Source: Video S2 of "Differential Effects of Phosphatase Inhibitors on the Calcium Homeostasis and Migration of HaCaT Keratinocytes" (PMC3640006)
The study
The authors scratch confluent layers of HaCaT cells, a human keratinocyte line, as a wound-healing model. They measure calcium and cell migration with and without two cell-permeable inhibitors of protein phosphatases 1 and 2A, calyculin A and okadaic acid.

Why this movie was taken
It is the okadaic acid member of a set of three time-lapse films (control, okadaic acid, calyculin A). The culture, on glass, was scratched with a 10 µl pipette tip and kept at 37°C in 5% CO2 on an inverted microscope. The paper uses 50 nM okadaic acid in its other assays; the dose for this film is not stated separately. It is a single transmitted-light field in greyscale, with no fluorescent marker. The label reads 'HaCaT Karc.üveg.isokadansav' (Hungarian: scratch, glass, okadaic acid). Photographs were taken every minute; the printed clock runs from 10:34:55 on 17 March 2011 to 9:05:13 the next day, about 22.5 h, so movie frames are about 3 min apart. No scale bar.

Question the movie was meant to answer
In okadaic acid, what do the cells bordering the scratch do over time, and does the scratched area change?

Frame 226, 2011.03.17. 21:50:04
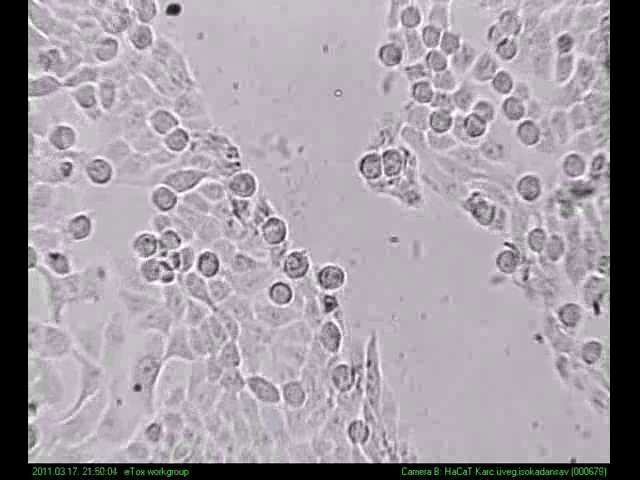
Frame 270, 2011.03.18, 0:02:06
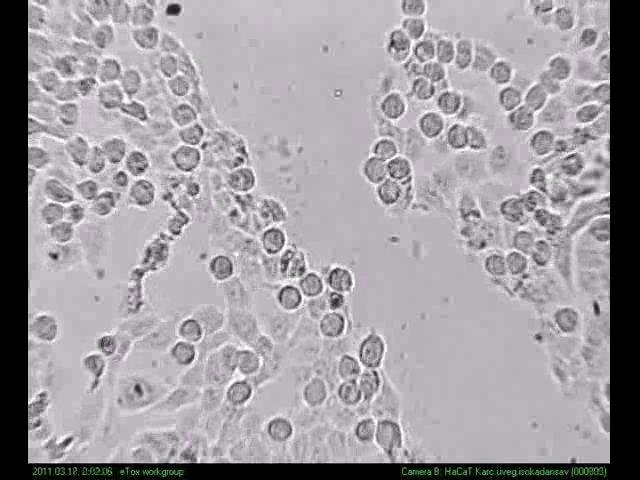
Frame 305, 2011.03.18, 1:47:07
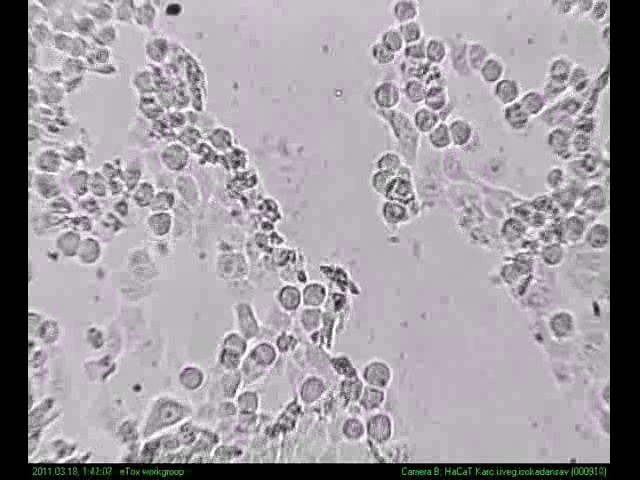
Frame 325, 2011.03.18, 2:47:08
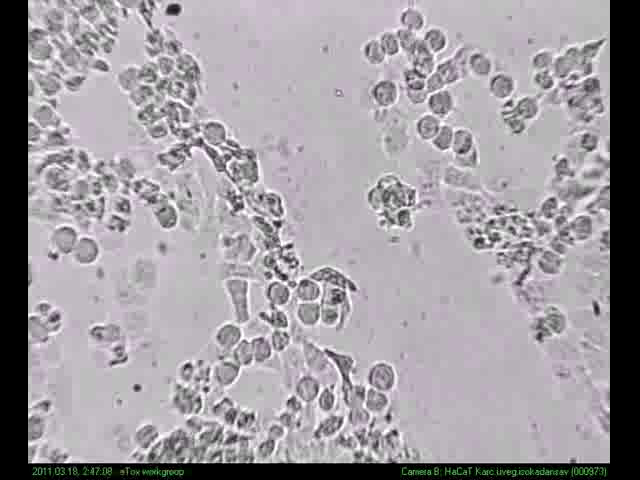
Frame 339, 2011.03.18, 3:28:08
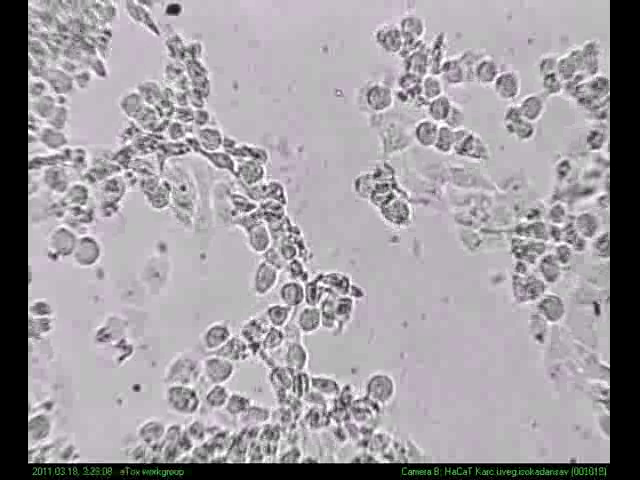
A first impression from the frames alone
The sheet fails like a dewetting film: openings, thick rims, cords, then separate islands. The frames show an ordered sequence: openings appear inside the sheets, their edges become rows of round cells, openings enlarge and merge, the tissue between them narrows to cords, and cords thin, break and recoil into mounds. In other epithelial systems a balance of contractility against adhesion is known to set a switch between spreading and retraction (active wetting and dewetting). The notes explain individual breaks by tension, but not the whole geometry as one physical transition. If phosphatase inhibition moves the sheet across such a threshold, that could also explain the long delay followed by rapid change. Inference only.

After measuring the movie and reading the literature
Drugged skin-cell sheet opens into cords and clumps
In one film of skin cells given okadaic acid, cells first kept closing a scratch, then rounded up, and holes opened inside the sheet and merged, leaving cords and clumps while the scratch edges roughly held.

What the idea needs and lacks: a threshold in cell density, island size, tension or adhesion. None could be tested here, and three predictions that could be checked came out against simple dewetting: margins did not retract overall, no distinct rim grew before frame 300, and most isolated cells did not stay spread.

What is seen, in 1 field of 1 film: both sheets first spread into the scratch, and no interior opening is measurable at frames 110-180. Scattered cells are already rounding, 8 detected at frame 150, 11 at 180 and 35 at 270. Openings then cover 0.8% of the field at frame 190, 8.1% at 300 and 16.6% at 390-400. Their number peaks at 8-10 and falls while the largest reaches about 29,000 px, so they merge. Strands narrow from 84 to 44 px, and at least 2 part, by eye. The count of large tissue pieces does not rise clearly. The control shows no openings; calyculin A shows small, late clearings at another magnification.

Pulling is clear at 1 of 2 openings. Cells beside the left one move away together at frames 240-310. Outward flow was positive in 9 of 12 windows on the left and 8 of 12 on the right, with a smaller sum on the right, while debris on the glass stayed put. The test of whether round cells mark later openings does not decide.

The left scratch margin gave up 10-21 px and the right went on inward. In the left opening 2 flat cells stayed spread until about frame 384-388, but roughly 5 other isolated cells did not. That leaves the threshold reading possible and weak.

The likelier account, by inference, is tearing of a tense and weakening sheet, with cell-by-cell toxicity a serious rival. The nearest paper, PMC11525174, shows calyculin A raising tension in suspended epithelial sheets until, after a delay, holes open in the bulk and merge; blebbistatin prevents it. PMC10008632 models hole, retraction and clumping in smooth muscle sheets as fracture and active dewetting. Okadaic acid rounding and loss of adhesion are known.

The source paper states lost extensions and connections; Figure 5 shows openings and cords without discussing them. What remains new is this combination in one film. Blebbistatin with okadaic acid, on single cells and islands of set size, would separate tearing, threshold and toxicity.

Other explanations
A. Active-dewetting threshold as the main cause (about 10%; retraction after tearing may still resemble dewetting). For: order of shapes, outward movement, and 2 flat cells in the left opening that stay spread until about frames 384-388, after nearby tissue withdrew; a flat patch in the opposite sheet persists to about 376-390. Against: free margins do not retract overall; no distinct rim before frame 300; and in the same crop of the left opening roughly 5 other isolated cells (two round, two shrunken, one large flat cell gone by 315) did not stay spread, so only about 2 of 7 did. Texture, a weak stand-in for density, did not mark future openings consistently: hole v rest 4.44 v 4.44 (130 to 240), 4.82 v 4.90 (150 to 240), 5.10 v 4.84 (150 to 300), 4.33 v 4.91 (180 to 300). A threshold in density or island size could not be tested.
B. Cell-by-cell toxicity as the main cause: rounding, lost contacts, death, clumping of leftovers (about 25%). For: rounding precedes openings and is scattered; okadaic acid does this to cells; most isolated cells rounded too. Against as sole cause: group movement at the left opening.
C. Loss in place with no transport (about 4%). For: round cells at early frames lay inside later openings about as often as area predicts: 0/11 v 4.9% (180 to 240), 2/20 v 5.5% (200 to 260), 4/20 v 10.8% (200 to 300), 0/24 v 10.4% (220 to 300), 2/26 v 8.9% (240 to 300), 5/26 v 16.2% (240 to 340), so this test does not decide. Against: kymographs.
D. Drift, splice or segmentation artefact (about 1%). Against: fixed debris, no splice in frames 180-414 beyond regular compression peaks.

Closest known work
Nearest: PMC11525174 (opened). Same: phosphatase inhibitor, delay, holes starting inside the sheet, merging, failure. Differs: suspended sheet, calyculin A, about 90 min, blebbistatin test done.
PMC10008632 (opened). Same: hole, retraction, tear-off and clustering on glass, modelled as fracture then active dewetting. Differs: smooth muscle, no inhibitor. It cites earlier monolayer dewetting and active wetting papers, not opened.
PMC3721204 (opened): okadaic acid rounding and loss of contact before death in neuroblastoma cells, higher dose.
PMC6414416 (opened): review; okadaic acid causes adhesion loss and rounding in keratinocytes and breast cells, including 50 nM in breast cancer cells.
PMC11908352 (opened): epithelial wetting, opposite direction.
Left as new: only this combination in one film, okadaic acid on glass-attached HaCaT, with interior opening while the scratch margins hold.

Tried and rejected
Came out against the dewetting reading: rim profile, margin retraction, island count, isolated-cell check. Did not decide: texture at future opening sites, round cells inside later openings. First optical-flow run gave no output; the half-resolution run is noisy late (about -3 px/frame in the control patch at 360). Round-cell detection undercounts touching cells after about frame 300, so its later fall is not biological. Stage drift rejected. Calyculin A clock unreadable. Sheet sway of tens of pixels around frames 180-260 not pursued. Ten searches found no report of okadaic acid dewetting a keratinocyte sheet. Not run: recoil speed, and the opening measure on the two comparison movies. No tool calls remained for the recheck, so it used existing outputs.

